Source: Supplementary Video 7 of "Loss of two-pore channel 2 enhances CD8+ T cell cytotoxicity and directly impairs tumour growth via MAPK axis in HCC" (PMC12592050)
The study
The authors ask what the endolysosomal ion channel TPC2 does in hepatocellular carcinoma, using wild-type, TPC2 knockout and TRPML1 (ML1) knockout lines of human Hep3B and mouse RIL175 cells. One part measures endo-lysosomal pH.

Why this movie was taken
Cells were given silica microparticles that act as ratiometric pH sensors, carrying pH-sensitive FITC and the reference dye RBITC, and were followed by confocal time-lapse at 37 °C and 5% CO2. Software tracked many particles at once. Single panel: grey image of the cells (apparently transmitted light), with circles on tracked particles and lines for their paths. Colour gives local pH: cyan = neutral, magenta = acidic, with blue and purple between. The caption does not state the cell line or genotype. Scale bar 5 µm. 19 frames; no clock is printed and the frame interval is not given (the time-lapse experiments ran for 15 h). The paper does not label individual cell structures here.

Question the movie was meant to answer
How do individual particles move over time, and does the local pH they report change, and if so when and where?

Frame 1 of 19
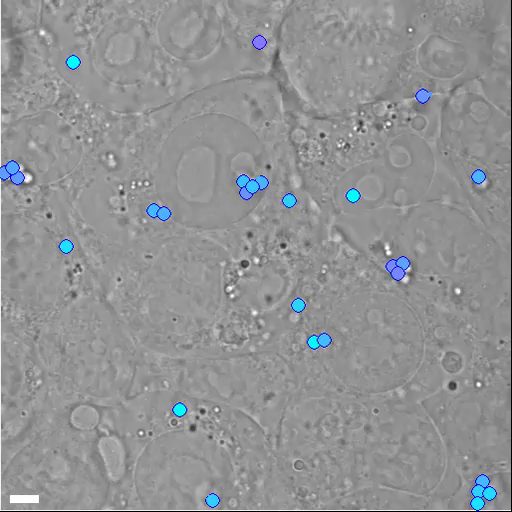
A confluent sheet of hepatocellular carcinoma cells carries about thirty pH-sensing silica particles. The cells press together along thin borders, and many have large nuclei with prominent nucleoli and granular, vesicle-rich cytoplasm nearby. One cell at the upper edge is in mitosis: it is rounded, shows no nucleus and holds short rods radiating from one point, which are very probably condensed chromosomes. In other cells, engulfed particles pass from near-neutral endosomes into late endosomes and lysosomes, carried by dynein and kinesin along microtubules. The V-ATPase pumps protons into these compartments, while ion channels and transporters help set how far the pH falls. TPC2, which releases sodium and calcium from endolysosomes, may influence this balance. FITC dims as it is protonated and RBITC serves as the reference, so each particle reports the pH immediately around it.

At this moment most particles sit in neutral to mildly acidified surroundings. The most acidic readings come from a lone particle near a cell border and from some members of clusters, including one at the edge of a large nucleus. Neighbours within a cluster differ, so they probably do not all share one compartment. Particles overlying nuclei presumably lie above or below them. Neutral particles could be in early endosomes or still outside the cell, since transmitted light cannot confirm uptake. No paths have accumulated, so movement and acidification remain to be seen.

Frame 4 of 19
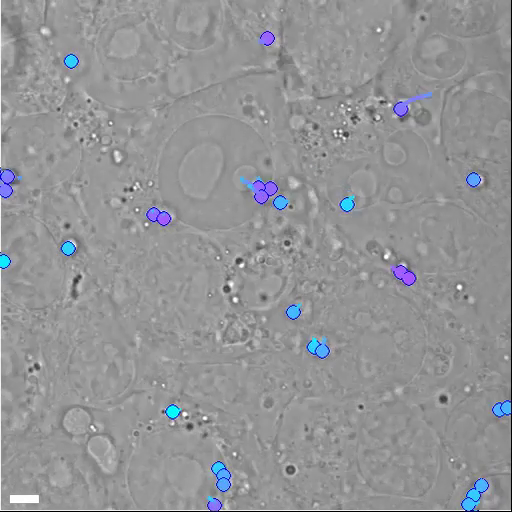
Several compartments are acidifying largely in place. The cluster at the edge of the large nucleus, the pair across from it and the group near the neighbouring cell border all step toward acidic readings frame by frame while moving only a few micrometres at most. This steady fall fits endosome maturation, with V-ATPase pumping outpacing proton leak; V-ATPase and TPC2 activity are not seen directly.

Cluster members acidify nearly in step, which weakens the earlier idea that they occupy separate compartments. They may share one or mature in parallel. The lower counts in two clusters probably reflect lost or overlapping tracks.

One particle travels about 4–5 µm from the cell border toward vesicle-rich cytoplasm, acidifying mildly, then slows. Dynein-driven transport is likely, though cell movement may contribute. Other particles, including one over a nucleus, stay near neutral, so they are in less mature compartments or still outside. Newly tracked particles may simply have entered the field or focus.

Mitosis continues in the upper cell. Its chromosome rods line up as a comb of parallel arms, withdraw toward the upper edge over frames 2–3 and are out of view by frame 4, as chromosomes drawn to a pole in anaphase would be; a second set is not seen.

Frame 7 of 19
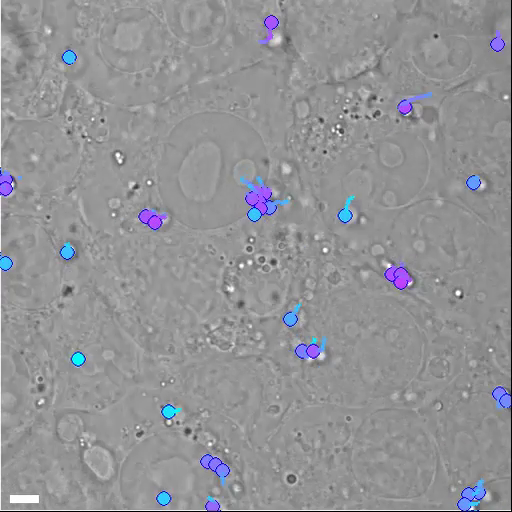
A second group of compartments is now acidifying, so maturation is staggered even within one cell layer. The pair beside the large nucleus in the lower half of the sheet leaves near-neutral over three frames, one particle turning clearly acidic and the other reaching the middle of the scale. The chain along another nucleus follows more slowly. Clusters that acidified earlier now acidify only slowly, about two thirds of the way to the acidic end, so the colour scale itself is not saturated. Proton pumping may be nearing balance with leak, although FITC also responds less as pH falls; in an earlier sensor of this kind the calibration flattens below about pH 5.2 (PMC9052195).

Transport and acidification look separable. The particle that travelled inward has paused, yet its surroundings keep acidifying. Another has drifted about 3 µm along its path while staying near neutral.

At the perinuclear cluster, one particle moves in and acidifies modestly, while a newly tracked neighbour stays near neutral against strongly acidic ones. That favours separate compartments for at least some members, so the earlier shared-compartment idea cannot cover the whole cluster; the neutral particle could even be outside the cell.

The dividing upper cell throws up a row of blebs along its lower margin at frame 5. In the cell just below the large nucleus, the nuclear region turns into a mottle of short rods by frame 7, probably condensing chromosomes.

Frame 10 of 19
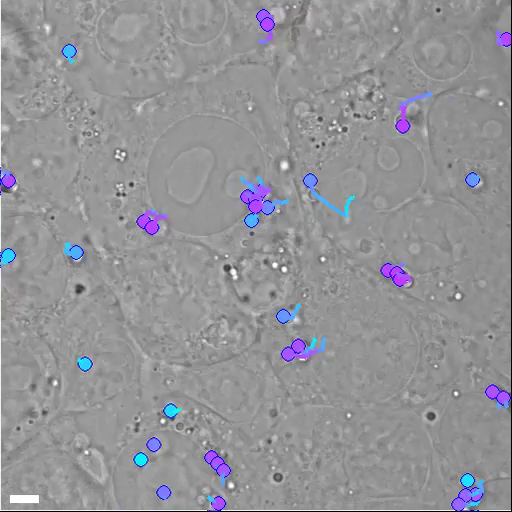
Acidification has now spread to most particle groups. The chain along the lower nucleus, the pair by the far cell margin and the older members of the cluster at the sheet's lower edge mostly go from mildly to clearly acidic within three frames. A particle overlying that lower nucleus reaches the middle of the scale almost in place, so late acidification needs no long transport, and those particles were probably already internalised. V-ATPase pumping would explain this, perhaps with lysosome fusion, though neither is seen.

Meanwhile the cell just below the large nucleus enters mitosis. Curved rods, very probably condensed chromosomes, fill its centre in place of a nucleus, and over frames 9–10 it rounds up, its border becoming a smooth arc against its neighbours.

The particle I called paused resumes travel in a new direction, covering about 3 µm as it turns strongly acidic. A near-neutral one moves about 8 µm past a nucleus toward the neighbouring cell, more than half of it in one step, and acidifies only mildly. Motor-driven transport is possible, but a bright body stays near its old position, so the tracker may have switched particles.

The neutral member of the perinuclear cluster drops only slightly. Several isolated particles hardly change, so they are probably in immature compartments or outside.

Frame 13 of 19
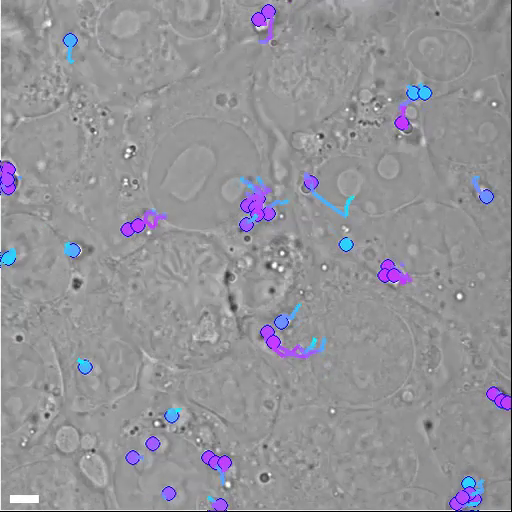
The slower compartments are now catching up. At the large nucleus, the lagging members of the cluster acidify stepwise until the last one nearly matches its neighbours. That particle was therefore very probably inside the cell, in a compartment that matured later, rather than outside as I had allowed. A near-neutral particle overlying the lower nucleus turns clearly acidic while shifting only 1–2 µm. Continued V-ATPase pumping fits both.

The mitotic cell below the large nucleus is now rounded, and by frames 12–13 its chromosomes form a rosette of rods pointing inward to a clear centre, fitting prometaphase or metaphase.

Acidic compartments remain mobile. The pair beside the lower-half nucleus travels about 4–5 µm together, staying acidic, toward the border facing the mitotic cell, and the pair left of the large nucleus moves about 3 µm away from it, just outside the rounded cell's upper shoulder. Travelling together suggests a shared or tethered compartment; motors could drive either path, but the rounding neighbour may also be displacing the cells around it.

The particle after the 8 µm jump acidifies almost in place. A near-neutral particle then appears about 4–5 µm from the jump's start, so a tracking switch remains possible.

A new near-neutral pair near a vesicle-rich region could be recent uptake or just entering focus. Some isolated particles move 2–4 µm with little pH change.

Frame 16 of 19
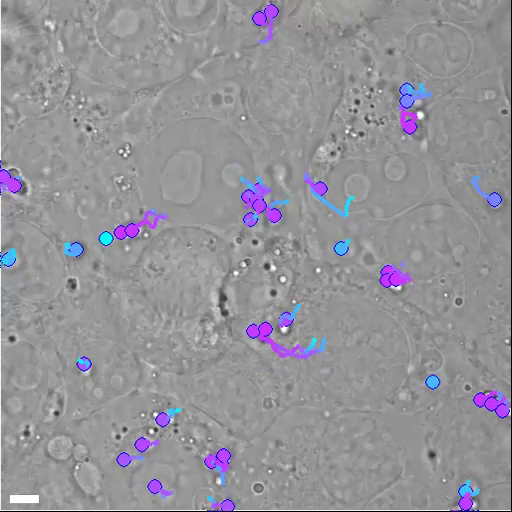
The remaining slow compartments are maturing one by one. In the vesicle-rich cytoplasm of the cell in the lower left of the sheet, one near-neutral particle turns clearly acidic in successive steps, and an isolated particle further up does so almost in place. Some isolated particles I thought might be outside were therefore very probably internalised, in compartments where V-ATPase pumping took effect late.

The mitotic cell appears to pass into anaphase: the rosette breaks up over frames 14–15, and by frame 16 a comb of parallel chromosome arms stands in its lower half under a domed upper half.

The near-neutral pair by the other vesicle-rich region also acidifies modestly, moving 1–3 µm and regrouping beside an acidic neighbour. This favours recent uptake, though the timing of entry was not seen. That neighbour loops back with little net progress and stays acidic; changes of motor direction or shifts of the surrounding cytoplasm could both do this.

Three particles around the lower-left nucleus shift about 2 µm the same way as nearby vacuoles, so cell movement probably contributes more than motor transport there.

The perinuclear cluster stays strongly acidic and changes little, consistent with pumping near balance with leak or with the sensor losing sensitivity at low pH. Two near-neutral particles are newly tracked; two at the far left margin barely change.

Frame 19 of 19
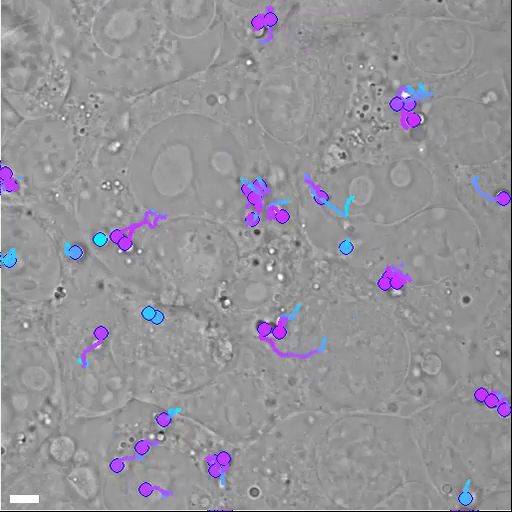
The last wave of compartments is completing its acidification while uptake or maturation elsewhere still lags. The pair beside the upper vesicle-rich region, which I called modestly acidified, falls frame by frame to clearly acidic as it shifts about 2 µm. An isolated particle at the far cell margin does the same over 1–2 µm. V-ATPase pumping into late-maturing compartments fits both.

The mitotic cell below the large nucleus completes division. A furrow cuts in from its left side at frame 17, and by frame 18 a new border separates an upper, still rounded daughter from a lower one.

Transport can also follow acidification: the isolated particle that acidified in place then travels about 6 µm in three uneven steps, holding its acidic pH, probably by motor transport. The third particle near the lower-half nucleus turns strongly acidic beside the pair, but one track there is lost, so a tracker swap is possible.

A near-neutral pair first tracked over the lower daughter at frame 18, close to the new border, stays near neutral, as does a particle next to two strongly acidic ones. These are in immature compartments or still outside.

Overall, most tracked particles end acidic, at staggered times and without needing long journeys. Without the genotype, TPC2's contribution cannot be read here.

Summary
Hepatocellular carcinoma cells hold pH-sensing particles, probably in endolysosomes, where V-ATPase is known to pump protons in while leak and ion channels oppose the fall in pH. Each particle reports one compartment's pH as it matures. No clock is given, so times are frame numbers.

At frame 1 most surroundings are neutral or mildly acidic. By frames 4–7 several clusters, including the one at the large nucleus and the one near a neighbouring cell border, are clearly acidic. By frame 10 acidification has spread to most groups, including the chain along the lower-left nucleus. Lagging compartments, some around isolated particles, follow over frames 10–16, and the last pairs by frame 19. Early acidifiers fall fast over about four frames, then keep acidifying slowly to about 80% of the colour scale. The display is therefore not saturated; pumping may approach balance with leak, or the sensor may respond less at low pH.

Tracked particles rise from about thirty to about forty, and about seven end near neutral or mildly acidic, in immature compartments or outside. Transport is intermittent: most particles shift a few micrometres, a few travel 6–10 µm, and cell movement contributes. The sheet also proliferates: an upper cell is in mitosis at frame 1, and the cell below the large nucleus condenses its chromosomes, rounds up around frame 10 and splits in two by frame 18.

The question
The movie answers it partly. Local pH clearly falls for most particles, at different times: early clusters by frames 4–7, more groups by frame 10, isolated stragglers by frame 16, and the upper pair and far-margin particle by frame 19. Acidification occurs beside nuclei, in vesicle-rich cytoplasm and near cell margins, often with only 1–3 µm of movement, so it does not require a long journey. Movement also continues at acidic pH (frames 10–16 and 16–19). Uptake is not visible, the 8 µm jump (frames 7–10) may be a tracking switch, and late-appearing particles lack a history. A few particles tracked for most of the movie drift by up to about a quarter of the scale while still reading near neutral to mildly acidic, so FITC bleaching could add a little to the slow changes but not explain the large falls. Rates and absolute pH cannot be read, and without the genotype TPC2's role remains open.

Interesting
1. Particle pH keeps falling or stays low in cells bordering the one that divides (frames 7–18). The large nucleus next to it slides about 4 µm, mostly in those frames, while the acidic cluster at its edge ends within about 1–2 µm of where it began. In other epithelial cells, mitotic rounding can deform confining surroundings (PMC4696517), so the division may be pushing the nucleus; I am fairly sure of the division and displacement, not of the cause. Test: nuclear and microtubule labels, comparing drift beside dividing and non-dividing cells.

2. A pair beside the lower-half nucleus moves about 10 µm by frame 16, while that nucleus shifts only about 2 µm. Its members probably share or are tethered in one moving compartment, driven by motors or partly displaced by the dividing neighbour; confidence is moderate. The other travelling pair's outward path partly matches its drifting nucleus and skirts the rounded cell, which weakens kinesin as the explanation there. Test: LAMP1 imaging with drift-corrected tracks and kinesin or dynein inhibition.

3. A near-neutral particle stays beside two strongly acidic ones in frames 16–19. It could be in a younger compartment, a leaky one, or outside; confidence is low. Test: an extracellular quencher, Rab5/LAMP1 labels, galectin-3 for damage, and bafilomycin.

